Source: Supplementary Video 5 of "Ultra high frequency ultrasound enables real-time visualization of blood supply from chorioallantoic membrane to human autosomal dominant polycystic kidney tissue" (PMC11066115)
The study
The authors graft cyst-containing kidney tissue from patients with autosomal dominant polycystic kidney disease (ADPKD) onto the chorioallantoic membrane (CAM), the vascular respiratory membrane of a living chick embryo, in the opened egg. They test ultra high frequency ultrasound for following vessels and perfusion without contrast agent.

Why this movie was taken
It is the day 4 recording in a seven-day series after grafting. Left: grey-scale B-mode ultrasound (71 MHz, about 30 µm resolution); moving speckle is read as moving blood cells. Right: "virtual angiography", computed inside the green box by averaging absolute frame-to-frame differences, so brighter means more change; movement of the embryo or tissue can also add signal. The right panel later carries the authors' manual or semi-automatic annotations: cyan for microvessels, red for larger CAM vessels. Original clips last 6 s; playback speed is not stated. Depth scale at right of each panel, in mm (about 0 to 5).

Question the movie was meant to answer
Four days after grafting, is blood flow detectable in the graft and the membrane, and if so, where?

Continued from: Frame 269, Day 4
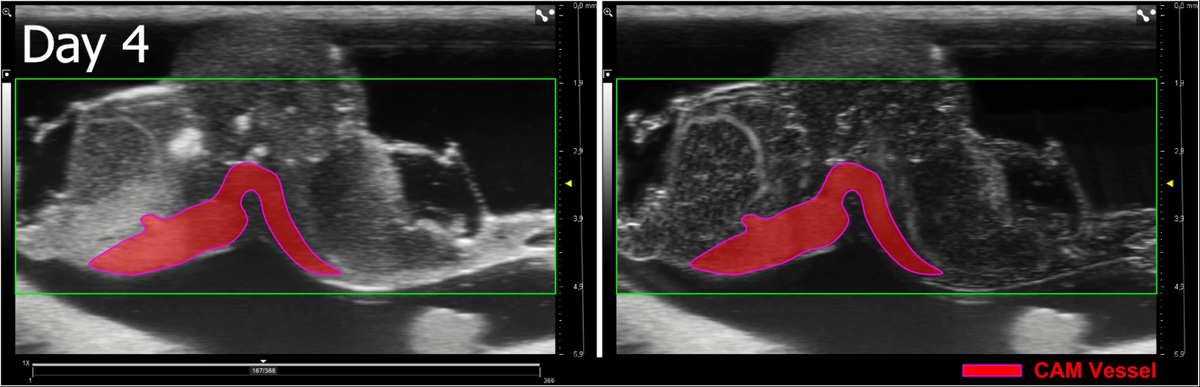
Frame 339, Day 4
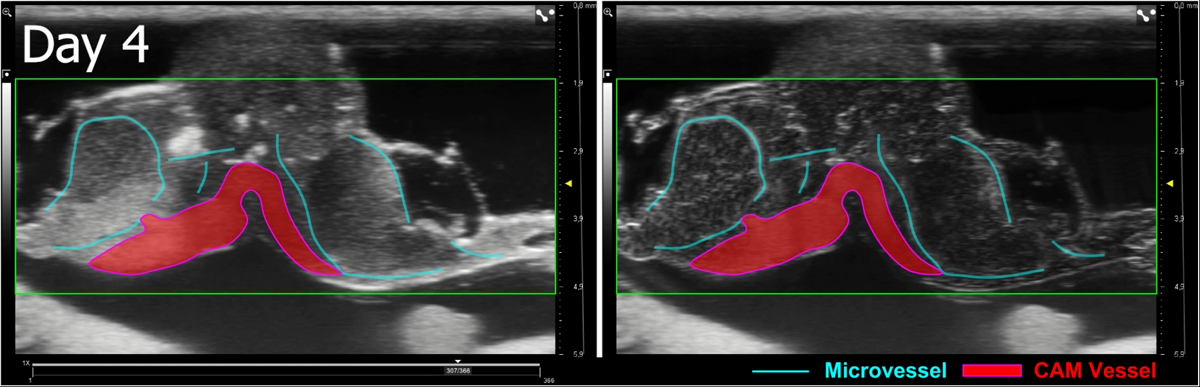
The authors now read the chick circulation as reaching small vessels around and within the graft, but the blinking tracings are annotation. No vessel opens over these 140 image frames, about 2.3 s if 366 span 6 s, in which the tissue rocks through seven or eight heartbeats around a steady position.

They mark the rounded body's rim, which I had described as unmarked, plus two short segments near the haze at the graft's base, the streak beside the descending limb and several reflective borders. Such vessels could be chick sprouts drawn by hypoxia-induced VEGF, or surviving human vessels joined to them; in related grafts chick and human endothelium mostly stayed apart and overlapped only here and there (PMC9330914).

The tracings are not equally supported. Speckle changes somewhat more than rocking explains along the rim facing the graft, in the haze, and in a patch about 0.3 mm wide just above the vessel's crown, near the top of the streak's tracing. Slow or sparse flow could do this, but so could tissue deforming. The tracing that leaves the outlined bump and runs beneath the rounded body shows no such excess. Perfusion of human tissue is therefore more plausible, but continuous supply remains unproven.

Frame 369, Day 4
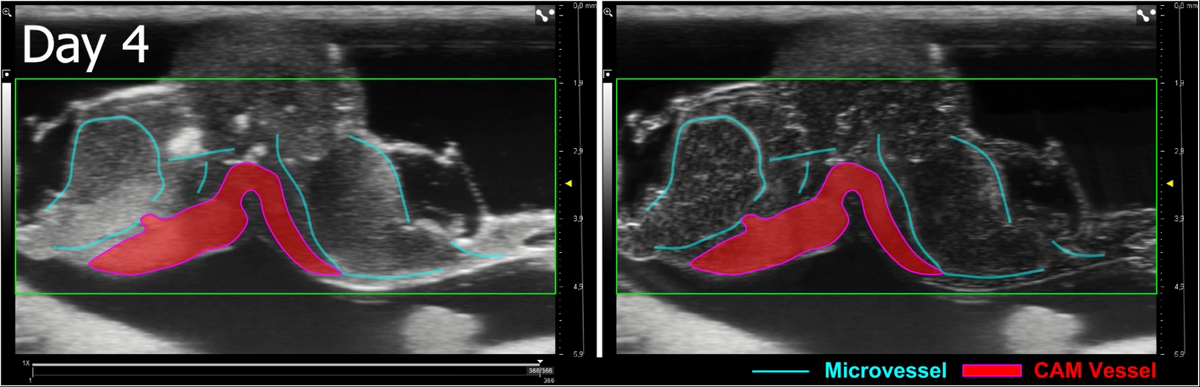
The chick circulation beneath the graft shows no lasting change to the end of the clip. These 59 image frames cover about 1 s if 366 span 6 s, or about three heartbeats. The membrane and graft rock with each beat and return to the same positions, the embryo stays quiet, and the microvessel tracings switching off and on are annotation.

With the tracings off, the dark slits in the bright mass prove to lie almost along the authors' branch from the bump. I had treated them as gaps in tissue, but they could be parts of a small vessel's lumen, darker than the strongly scattering tissue around it. Fluid clefts would look the same, and no distinct flow-like band follows them in the difference map: the speckle along that branch returns after each beat like that of its surroundings. The rounded body's rim is distinct on the side facing the graft and vaguer on its outer flank, so a complete vascular ring is less secure.

Day 4 thus supports flow in the CAM, makes small vessels around the human tissue plausible, and leaves perfusion deep within it unproven.

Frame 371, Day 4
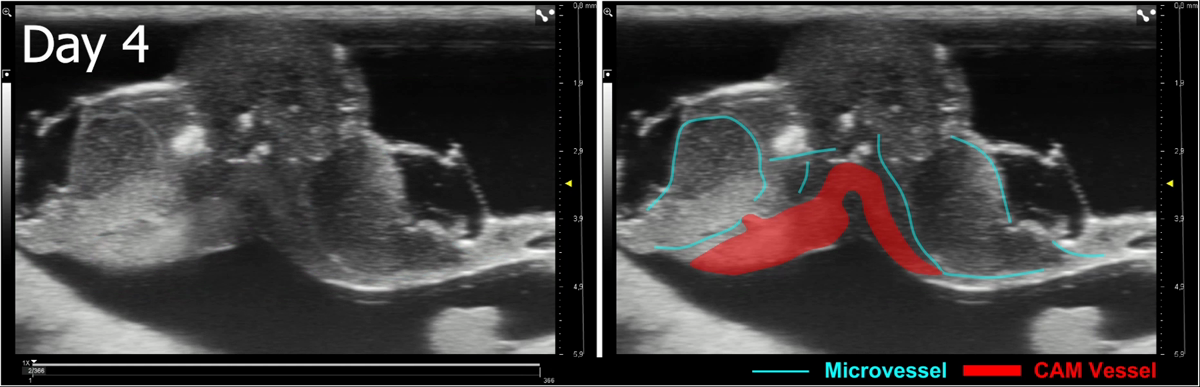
The embryo moves beneath the graft during the recording, while graft and membrane shift much less. The clip has jumped from its end back to its start, so this is a comparison across the whole recording, about 6 s if the stated length applies, and not sudden growth. The embryo's near surface differs in height by roughly 0.2 to 0.3 mm, and the bright mass above it by less than 0.1 mm.

A rounded structure about 1 mm wide under the probable allantoic fluid lies roughly 0.3 mm further from the vessel's arch at the start than at the end, and its top is flatter. It is probably a large blood vessel rather than part of the embryo's body: its even echo is reshuffled from frame to frame like that of the CAM vessel, unlike the embryo's fixed texture. It could be an allantoic vessel on its way to the membrane, displaced as the embryo moves.

The fluid probably cushions the graft, though only partly. Over plain grey-scale, the rounded body's tracing matches its visible rim, but the CAM vessel's upper border still lacks a distinct wall. The tracings add no flow evidence, so deep graft perfusion remains unproven.

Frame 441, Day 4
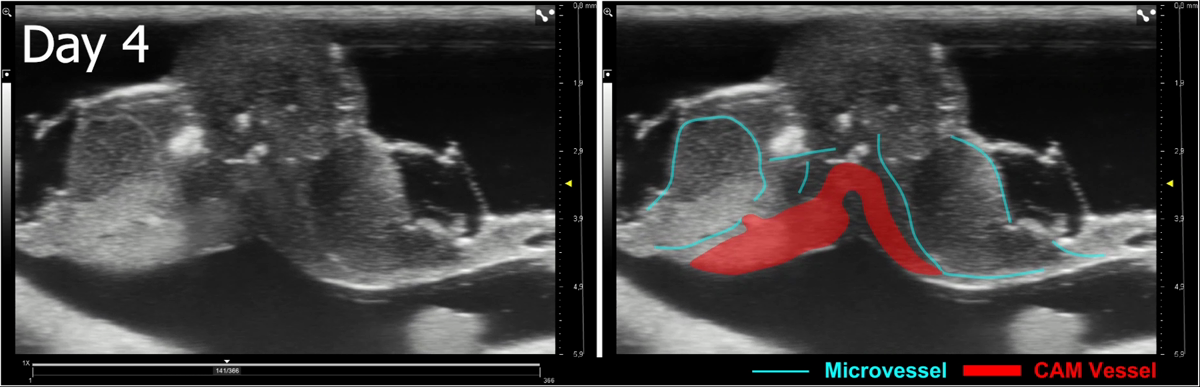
The embryo shifts beneath the membrane while the graft and presumed CAM vessel move only slightly. After a brief jolt in the first 0.3 s or so, its sloping surface draws back from the underside of the bright mass by 0.2 to 0.3 mm, mostly in the second half of this 2.3 s interval (139 image frames, if 366 span 6 s), and then stays there. The round structure in the fluid, probably a large blood vessel, slides about 0.3 mm toward the arch and its flattened top becomes domed, as if a different part of it entered the imaging plane. The embryo is probably rolling or sliding, by its own movement or an amnion contraction, and tugging this vessel along.

The graft is only partly isolated. The bright mass follows the embryo down by roughly 60 to 100 µm, while the far flank moves much less and the fluid gap widens. Once the embryo settles, the heartbeat stands out: the membrane above and the embryo below move in nearly opposite directions every 0.30 s, so the gap narrows and widens with each beat.

The slits in the bright mass fade and return in place, so they give no direction of flow. The unchanged tracings leave graft perfusion unproven.

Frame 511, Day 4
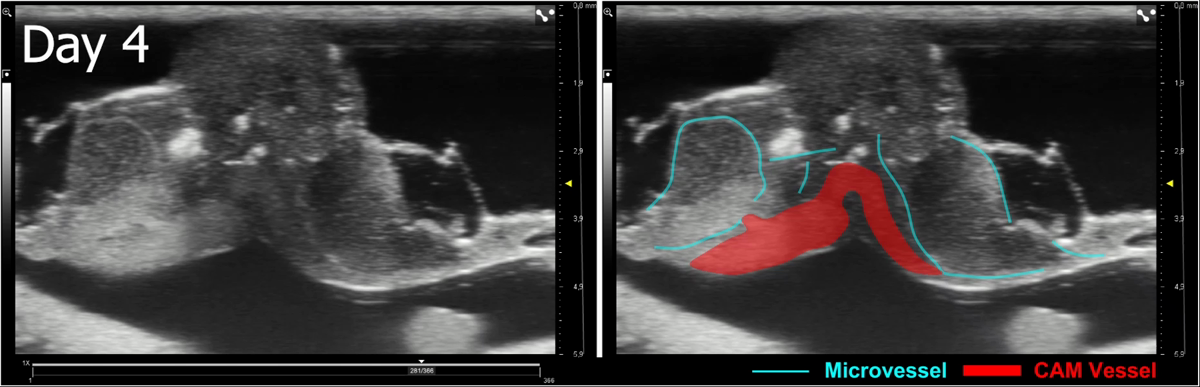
The embryo has largely come to rest beneath the membrane, so the heartbeat is now the main movement in graft and CAM. Over this stretch of about 2.3 s (140 image frames, if 366 span 6 s), membrane, rounded body and graft rise and fall together every 0.30 s, about 200 beats per minute. The embryo's surface below and one edge of the large round vessel in the fluid pulse at the same rate. Embryos of this age typically move in bouts, so the quiet may be a pause, though one short clip cannot show a rhythm of body movement.

The reflector in the probable allantoic fluid is the one seen earlier, since the clip is replaying, and adds no independent evidence. It flashes several times, latterly about once per beat, then fades, so the heartbeat is probably rocking a particle or membrane point through the imaging plane.

The slits in the bright mass ride with the beat and return at the same sites after fading, suggesting fixed clefts or lumens; their own echo shows no clear pulse. Speckle in the vessel never returns, whereas the rounded body's does, even after five beats. The unchanged tracings add no evidence, and deep graft perfusion remains unproven.

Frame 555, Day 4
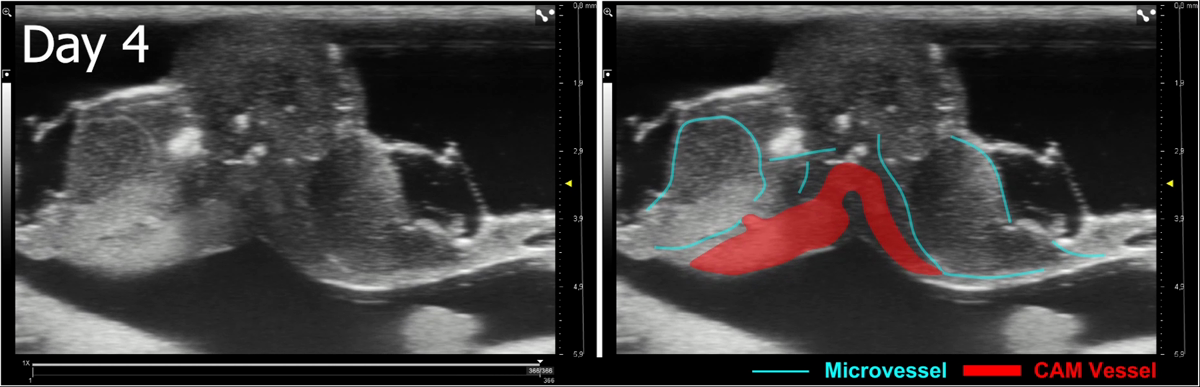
The heartbeat keeps rocking the graft and chick membrane around fixed positions while the embryo stays quiet to the end of the clip, extending the lull by about 1.4 s (85 image frames, if 366 span 6 s), or four to five beats. The embryo's sloping surface and the large round vessel in the fluid end almost where they began, so the earlier withdrawal is neither resumed nor reversed, but both pulse with each beat.

In the bright mass, the lower slit persists, the upper slit and neighbouring streak vary back and forth, and the border with the wedge sharpens and blurs. The embryo's shift is therefore not needed to explain these changes. Rocking tilts reflectors through the imaging plane and may contribute, but once this motion is allowed for, the slit and streak follow no clear beat, so ordinary speckle fluctuation is also likely.

Speckle in the wedge and arch is still renewed within 33 ms, while the graft's returns with every beat. Day 4 thus supports flow in the CAM beneath the graft and makes small vessels around its lobes plausible. The tracings are fixed, and a continuous route carrying blood deep into the human tissue remains unproven.

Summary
On day 4, the chick heart drives blood through a large CAM vessel that arches beneath the human ADPKD tissue. Early difference signal mainly traced shifting boundaries. By frame 27 of 366 (about 0.4 s if the clip spans 6 s), a still grainy band ran from the wedge beneath the rounded body, over the notch and down its far side, and it became smooth with longer averaging. It kept its course to the end. A heartbeat of about 200 per minute rocks membrane, rounded body and graft together by roughly 15 to 40 µm every 0.30 s.

The embryo jolted at the start, then drew back by 0.2 to 0.3 mm, mostly 1 to 2 s into the clip, and stayed quiet for about 4 s. The membrane beside it followed by 0.1 mm or less. A round structure about 1 mm wide in the fluid, probably a large allantoic vessel, slid about 0.3 mm. The clip replays with the authors' vessel tracings added, so their appearance is annotation. No vessel grew.

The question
The movie answers partly. Flow in the membrane is well supported: speckle in the band is largely replaced within 33 ms and does not return at the same phase of later beats, whereas graft speckle returns almost unchanged, even ten beats later. The authors outline the band as a CAM vessel (frame 111); the renewed speckle fills about half to two-thirds of that outline. Flow in the graft is only plausible. Of the traced microvessels (frame 307 and the final overlay), the rim facing the graft and the haze at its base change a little more than rocking explains, as does a patch just above the vessel's crown. Others follow reflective borders without such excess. No continuous channel enters the graft. Vessels below about 30 µm could be missed, so absent signal does not prove absent perfusion.

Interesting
First, the rounded body is filled with speckle that stays fixed over ten beats, so it is not a blood-filled lumen and probably not a freely fluid cyst. Its rim gives a band of signal about 0.1 mm wide. It could be a vessel in a cyst wall, or a reflective wall deformed by pulsation. Confidence in fixed contents is good, in a rim vessel low to moderate. Injected fluorescent lectin or microbubbles, then sections stained for human and chick endothelium, would test this.

Second, the CAM vessel arches up to the graft's base, where the flow-like patch lies above its crown. The graft may have adhered and pulled the membrane upward, shortening the diffusion distance, or the membrane may have folded at grafting. The arch is clear; its cause, and the patch as a branch, are guesses. Daily three-dimensional scans and staining for contractile myofibroblasts could separate the causes of the arch.

Third, the membrane followed the embryo by only about a third of its shift, so allantoic fluid may partly isolate the graft, yet every heartbeat still reaches the tissue. Confidence in both motions is good, in cushioning moderate. Tracking speckle before and after partly draining the fluid would test it.

